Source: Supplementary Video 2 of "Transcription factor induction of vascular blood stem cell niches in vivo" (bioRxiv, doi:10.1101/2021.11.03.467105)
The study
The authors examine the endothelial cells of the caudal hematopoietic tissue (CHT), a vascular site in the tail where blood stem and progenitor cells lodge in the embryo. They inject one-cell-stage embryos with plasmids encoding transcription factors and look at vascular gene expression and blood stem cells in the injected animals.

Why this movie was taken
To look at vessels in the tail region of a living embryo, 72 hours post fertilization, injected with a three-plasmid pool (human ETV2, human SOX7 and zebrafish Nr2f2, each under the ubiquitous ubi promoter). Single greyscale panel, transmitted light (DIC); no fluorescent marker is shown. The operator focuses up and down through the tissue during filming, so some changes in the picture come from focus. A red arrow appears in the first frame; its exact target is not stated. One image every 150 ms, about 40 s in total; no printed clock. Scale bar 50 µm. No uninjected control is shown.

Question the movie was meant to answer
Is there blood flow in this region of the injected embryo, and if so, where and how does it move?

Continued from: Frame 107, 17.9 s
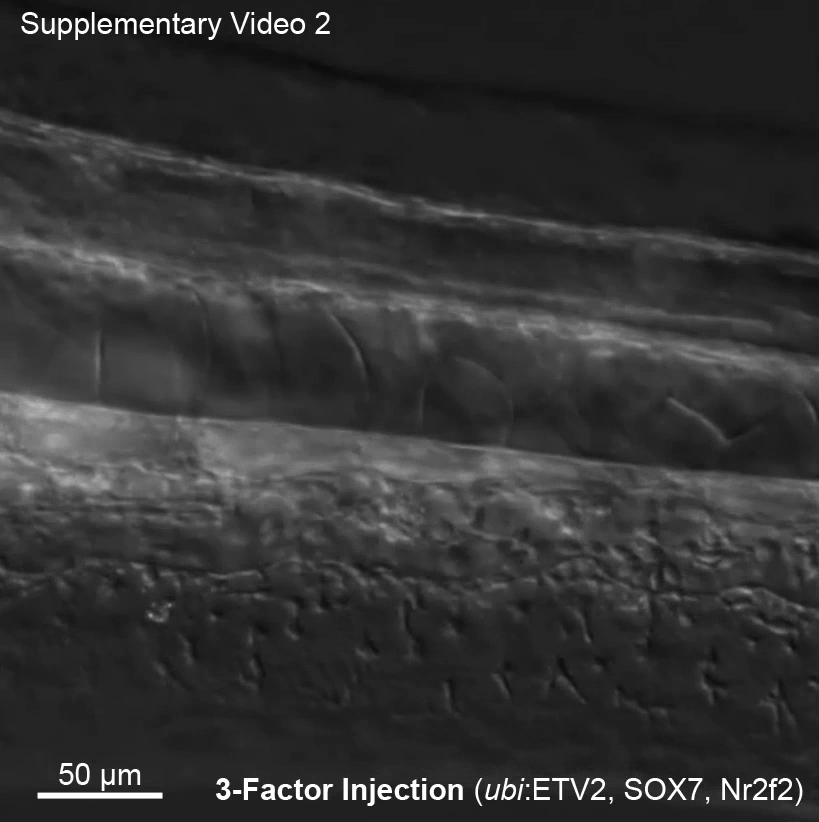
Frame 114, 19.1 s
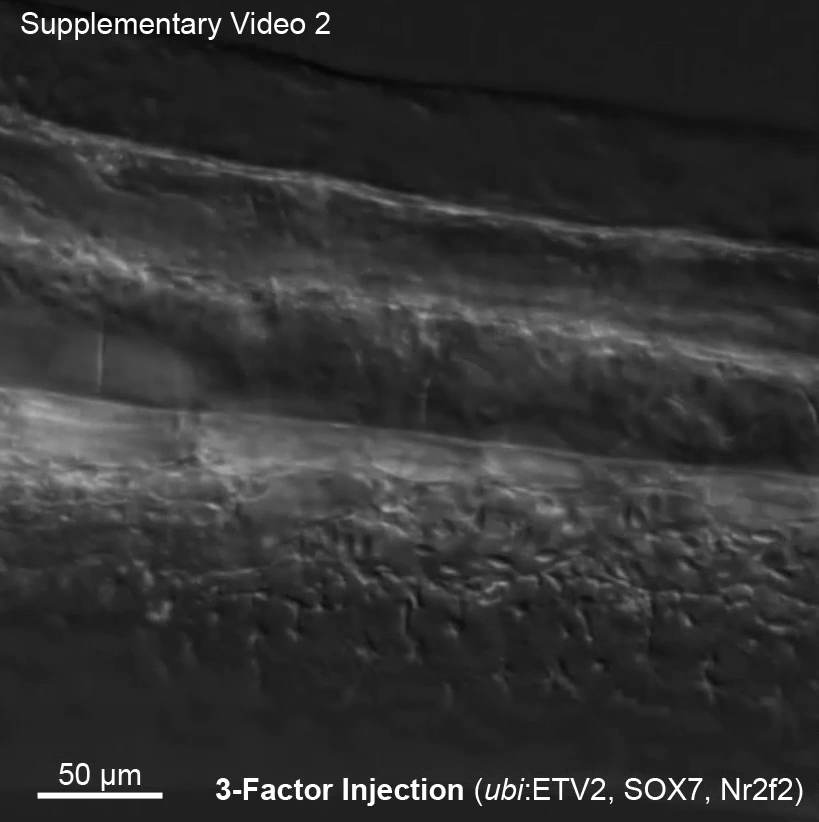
Red cells fill a broad venous bed beneath the caudal artery and flow through it headward at about 31 µm/s. As focus moves toward the flank of the notochord, many separate rice-grain-shaped bodies about 8 to 10 µm long sharpen at mixed angles and tumble as they advance. Small upright sets, two or three cells side by side, stand out at 18.6 to 18.7 s and in different places by 19.1 s, as expected for cells carried some 12 µm in that time. The branched fin-fold cells just ventral hold position, so tissue drift is not responsible. Slow, loosely ordered flow of this kind would give circulating cells time to touch the venous wall, which is probably what makes such beds suitable for lodging.

The upright stack noted at 17.9 s has dissolved by 18.6 s, with no persistent walls in its place. That weakens the cross-branch reading and favours a passing group of cells, although a branch could simply have left focus. The artery has gone smooth as the plane leaves it, which neither shows nor excludes fast flow.

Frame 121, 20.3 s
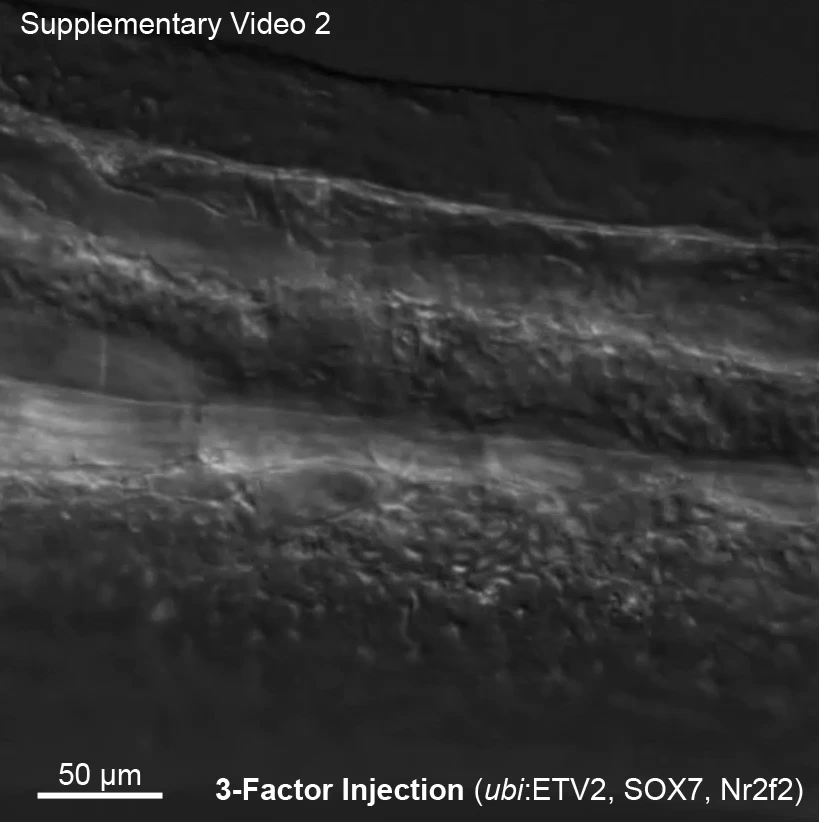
Red cells keep flowing headward through the venous bed beneath the artery, at about 31 µm/s, turning as they go. The notochord wall and artery border hold position. Individual sets of upright cells are replaced within a second, as passing cells would be.

A smooth, lens-shaped body sharpens against the artery's underside, at the foot of the cross-axis channel. Its outline stays put, but its darker inner patch changes shape from image to image, as in the views before 8.6 s. It is therefore probably a small vascular space receiving blood from the channel, not a resident cell.

As focus approaches the notochord's flank, the granular band comes back in two parts. Rounded bodies in it sharpen in place, as fixed tissue does, while cells along its dorsal side already move toward the channel at about 28 µm/s. The headward stream is also traceable again, at about 125 µm/s. The slow vessel suggested there earlier is thus confirmed beside resident tissue.

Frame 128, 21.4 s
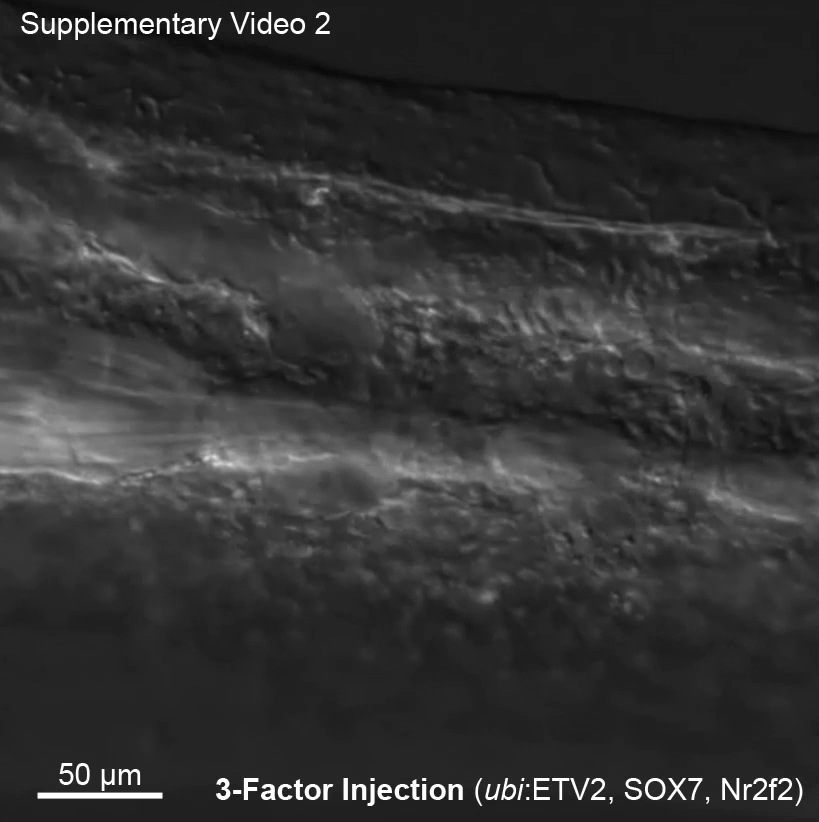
Red cells move through the wide vascular space beside the notochord, toward the channel's mouth, at about 28 µm/s. As focus reaches this depth, slender bodies stand side by side along the band's dorsal margin from 20.9 s, and the row slides on while each cell's tilt changes. They quicken to about 40 µm/s where the vessel turns into the channel. Ring-shaped bodies just below, about 11 µm across, appear and then hold position, consistent with resident tissue or wall cells beside moving blood. From the headward side, sparser cells of the second stream come in at about 110 µm/s.

A thin, irregular dark line also sharpens along the notochord's flank. It does not move or carry cells, so it is probably a tissue border rather than a vessel. The ventral venous bed fades with focus, yet its blurred cells still travel headward. Blood dorsal to the notochord could be ectopic, but normal dorsal vessels remain possible without a control.

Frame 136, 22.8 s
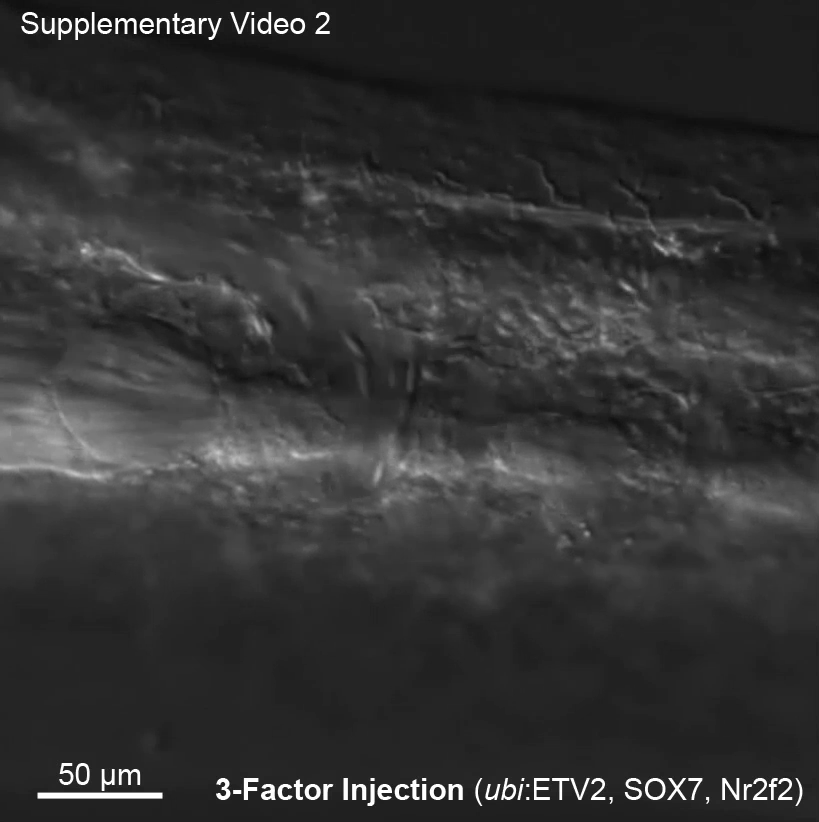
Red cells converge on the cross-axis channel from two sides, making it a confluence rather than an isolated vessel. One stream comes from the headward side, running tailward and ventrally: a rice-grain-shaped body there advances toward the channel from 21.9 to 22.5 s in steps of about 6, 10 and 12 µm, speeding up from about 40 to 70 µm/s, and others in the stream exceed 100 µm/s. The other stream leaves the wide vessel at about 26 µm/s, where slender bodies lie along the axis at its mouth by 22.6 s and turn across it.

Cells from the two sides run in side-by-side lanes where they meet, and a group followed from 22.5 to 22.6 s moves about 17 µm ventrally, close to 100 µm/s, to reach the bright band by 22.8 s. The cells stretch and align along the flow as it accelerates into the narrower vessel. Two inflows sharing one outlet explain both the lanes and the rise in speed. Such a junction could be ectopic, but no control tests this.

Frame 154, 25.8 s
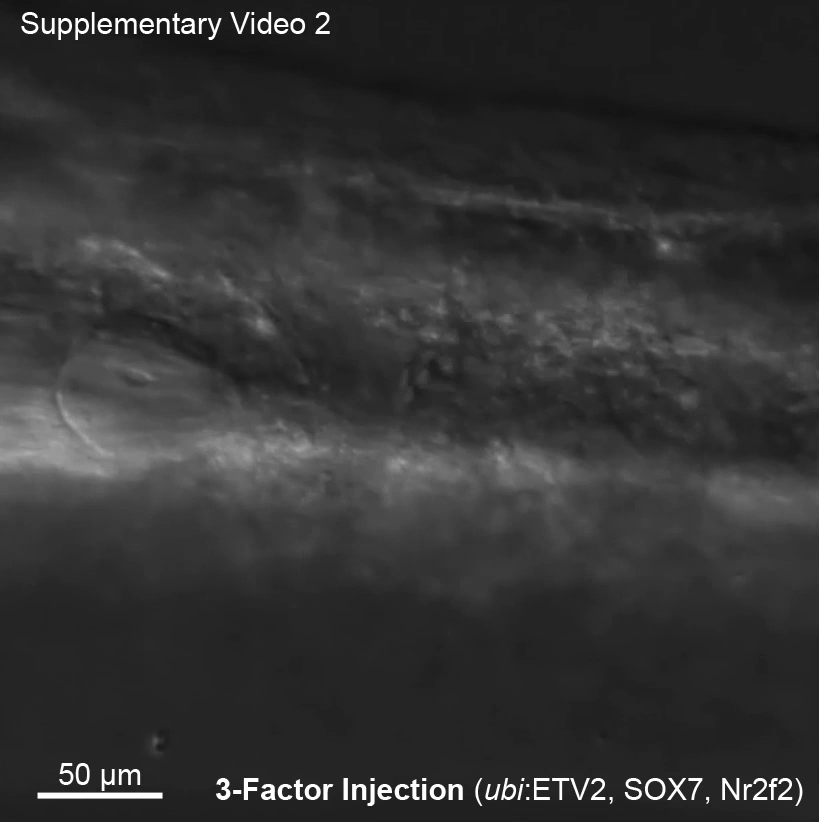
Red cells keep draining from the wide vessel into the cross-axis channel by turning through a curved mouth, and the second stream keeps joining them. Slender bodies lie along the body axis at the mouth at 23.8 s, form a bent chain from the granular band into the channel by 24.3 s, and stand in a steeper file pointing toward the bright band at 25.3 s. They round the bend at about 38 µm/s and run down the channel at about 115 µm/s, while the surrounding granular tissue holds its pattern. Beyond the bright band the flow turns headward beneath the notochord at roughly 95 µm/s, which fits drainage into the venous side.

Oblique single cells cross the smooth tissue on the headward side, for example at 24.3 to 24.6 s, arriving at about 130 µm/s. They are sparser than the cells from the wide vessel, so the two inputs are unequally filled. By 25.8 s a thin curved boundary in the adjoining muscle is distinct while most of the vessel fades with focus; dimming does not mean flow stopped.

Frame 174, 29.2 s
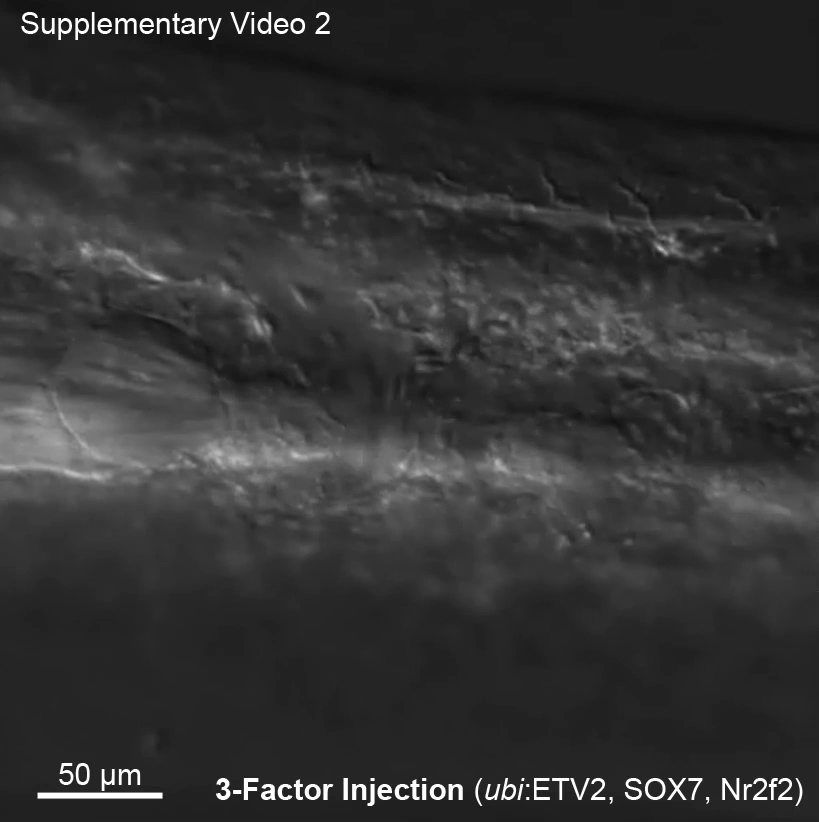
Red cells keep turning out of the wide vessel and draining through the cross-axis channel, a lasting, perfused route. A small group can be followed from the mouth at 27.5 s to the far edge of the bright band at 28.2 s: its steps grow from about 7 to 18 µm, so it speeds up from roughly 40 to 107 µm/s as the lumen narrows and the second stream joins. At 28.7 s a curved train about 50 µm long runs along the body axis out of the granular band and bends toward the bright band. By 29.2 s cells lying along the axis occupy the mouth, with steeper, fainter streaks beyond. Their changing tilt fits flattened cells aligning with flow around a bend, while neighbouring tissue sharpens largely in place.

The second stream runs throughout, at about 120 µm/s: oblique streaks converge from the headward side at 27.5 s, and separate slender bodies lie there at 28.0 and 28.7 s. Whether this confluence is ectopic remains untested.

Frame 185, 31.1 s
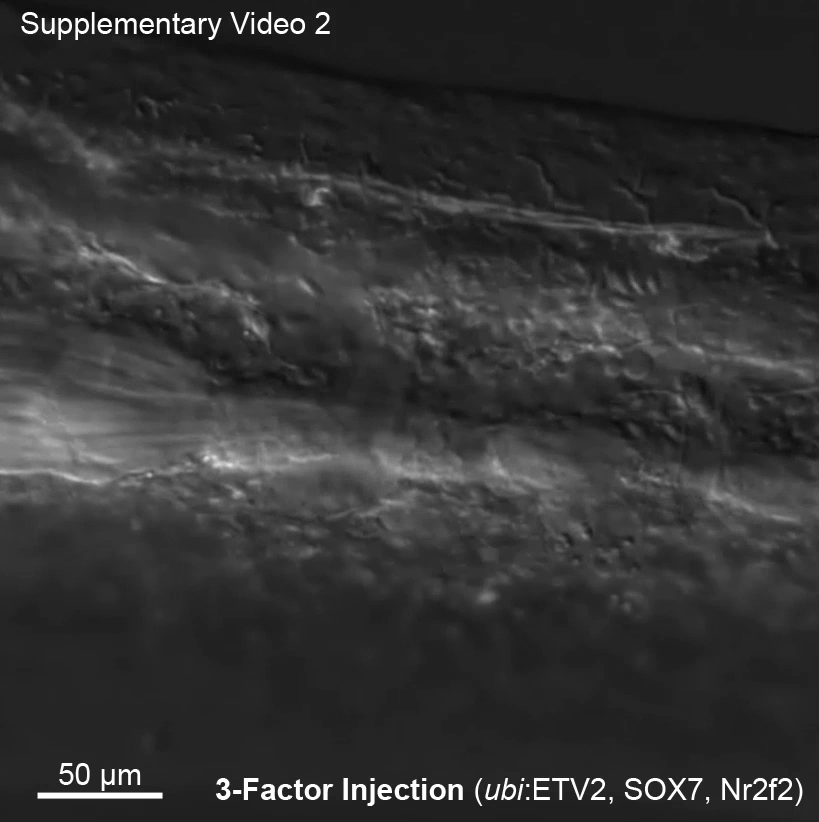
Red cells drain through the cross-axis channel and pass beyond it, under the notochord. At 29.5 s a bent file of slender bodies about 50 µm long runs from the wide vessel's mouth, turning across the axis toward the bright band. By 29.9 s the file has thinned and an oblique pair lies at the band's far edge, and a curved streak follows the same turn at 30.7 s. With flow down the channel at about 120 µm/s and headward motion past its foot, the channel empties toward the caudal venous bed, against the direction of the artery.

Farther along the wide vessel, red cells form a row on its dorsal side: a few tilted bodies at 30.0 to 30.4 s become about five, stacked side by side over roughly 25 µm, by 31.1 s. The row moves toward the channel at about 31 µm/s while ring-shaped bodies below hold position, so fresh cells keep arriving from the tail side. Such regular stacking suits slow, crowded flow. The channel fades as focus moves, which does not show that it stopped carrying blood.

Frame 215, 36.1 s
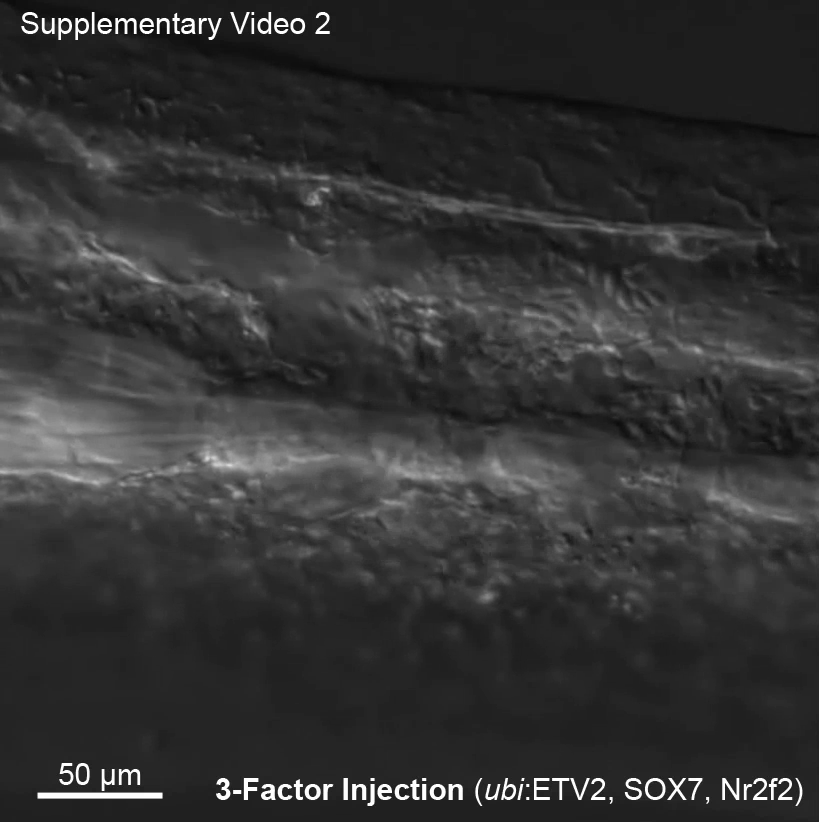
Red cells stream along the dorsal side of the granular band toward the channel at about 28 µm/s, and this is the cleanest view of that flow so far, because focus stays nearly constant while the cells change. The stacked row at 31.1 s gives way to fewer, differently placed cells by 32.7 to 33.6 s. Tilted slender bodies stand there again at 35.3 s, and by 36.1 s they spread into a fan, with wavy, more axis-aligned bodies beside it. The pattern in the vessel is almost wholly renewed between images, whereas ring-shaped bodies just below hold position throughout, as resident or wall cells would.

The fan suggests flattened cells reorienting where flow bends or widens. Dark bodies over the notochord's flank nearer the tail belong to a third path, a cross-axis vessel that carries cells headward, then ventrally, to the venous bed at about 26 µm/s. The main channel, though blurred at this depth, still carries cells ventrally at well over 100 µm/s. An ectopic origin remains untested.

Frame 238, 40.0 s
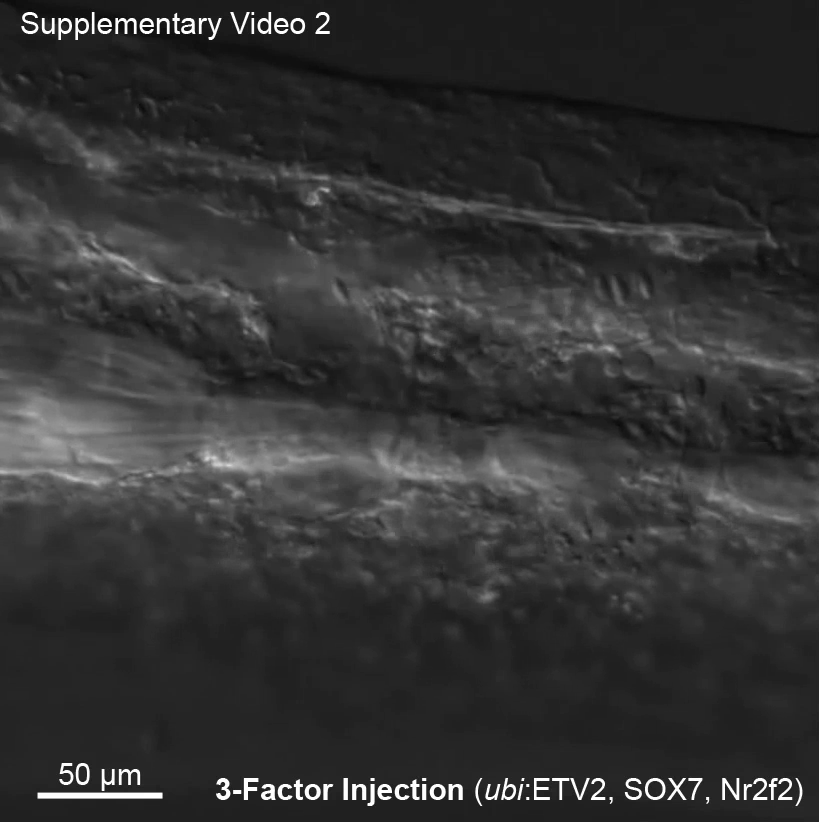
Red cells are still passing through the wide vessel at the end of the movie, in a crowded stream running headward to the channel at about 28 µm/s. With focus nearly constant, the fan at 36.1 s breaks up into mixed tilts by 36.8 s. An axis-aligned pair in the vessel at 39.3 s shifts about 5 µm toward the channel by the next image, and by 40.0 s about four upright cells stand side by side over some 20 µm on its dorsal side. The granular cluster and ring-shaped bodies hold position, so this is flow, not drift.

The second stream still arrives from the headward side, at about 110 µm/s: isolated slender bodies appear on the smooth side of the granular cluster, two about 20 µm apart at 38.1 s and one at its edge at 40.0 s. Its cells are sparse, as in a less filled tributary. At the channel's foot, cells enter the lens-shaped space under the bright band and keep changing its inner shading, so the channel still drains.

Perfusion and its direction are therefore well supported, but an ectopic origin remains unproven without a marker or control.

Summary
In normal three-day zebrafish, the heart drives red cells tailward through the caudal artery, and they return through a venous plexus. Here, red cells also run through a connected set of vessels beside and dorsal to the notochord. A wide, crowded vessel, about 14 µm across, carries them headward at about 28 µm/s throughout the movie's shallow views (0 to 9 s, 19 to 40 s). They turn ventrally into a channel under 10 µm wide over the notochord's flank and speed up to about 110 µm/s. A sparser stream joins there from the headward side at about 120 µm/s. Past the notochord the channel's flow turns headward beneath it, into a lens-shaped space. A third, cross-axis vessel nearer the tail tip also drains ventrally, at about 30 µm/s.

Deeper focus, from about 8 to 20 s, shows the caudal artery beneath the notochord, with pulsed tailward flow (one wall-side cell averages about 145 µm/s, 14.7 to 16.7 s), and the venous bed below it, flowing headward at about 30 to 40 µm/s. Those two fit normal anatomy.

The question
Answered for flow, not for its cause. Blood flows in every vessel named above, and cells step consistently in one direction while neighbouring ring-shaped cells stay put. The route is wide vessel plus headward stream, then channel, then probably the caudal venous bed; the last junction is the least clear step. Speeds assume the frame times used here; a strict 150 ms interval would raise them by about 12 percent. This movie has no marker or control, so it cannot show that the injected factors formed these vessels. The authors' legend calls the region an ectopic patch of CHT-like vessels. In a companion movie of other embryos, up to about 42 hours, a control has evenly spaced cross vessels joined along the back, while an injected embryo carries extra endothelial patches dorsally in the tail, which makes that reading plausible.

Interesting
First, the wide dorsal vessel flows at the pace of the venous bed (about 28 against 30 to 40 µm/s), steadily and without a visible pulse, and faces resident cells. It could therefore act like a venous niche; moderate confidence. Published peak speeds in normal venous intersegmental vessels at this age are about 850 to 920 µm/s (PMC9251365), far above anything here, though peaks and imaging conditions differ. Image kdrl:GFP with gata1:DsRed in injected and uninjected siblings, adding arterial and venous reporters.

Second, the two inputs differ: one crowded and slow, one sparse and fast, meeting from opposite ends of the body axis. Uneven red-cell partitioning upstream, or an arterial source for the fast stream, could cause this; low to moderate confidence. Fast light-sheet imaging could count cells and trace each branch to its source.

Third, ring-shaped cells, about 11 µm across, remain beside the moving blood at the start and the end of the movie without shifting. They could be endothelial, stromal or lodged blood cells, perhaps progenitors sheltering in slow flow. Their stillness is secure, their identity unknown. Runx1:mCherry with kdrl:GFP, followed for hours, would distinguish these.

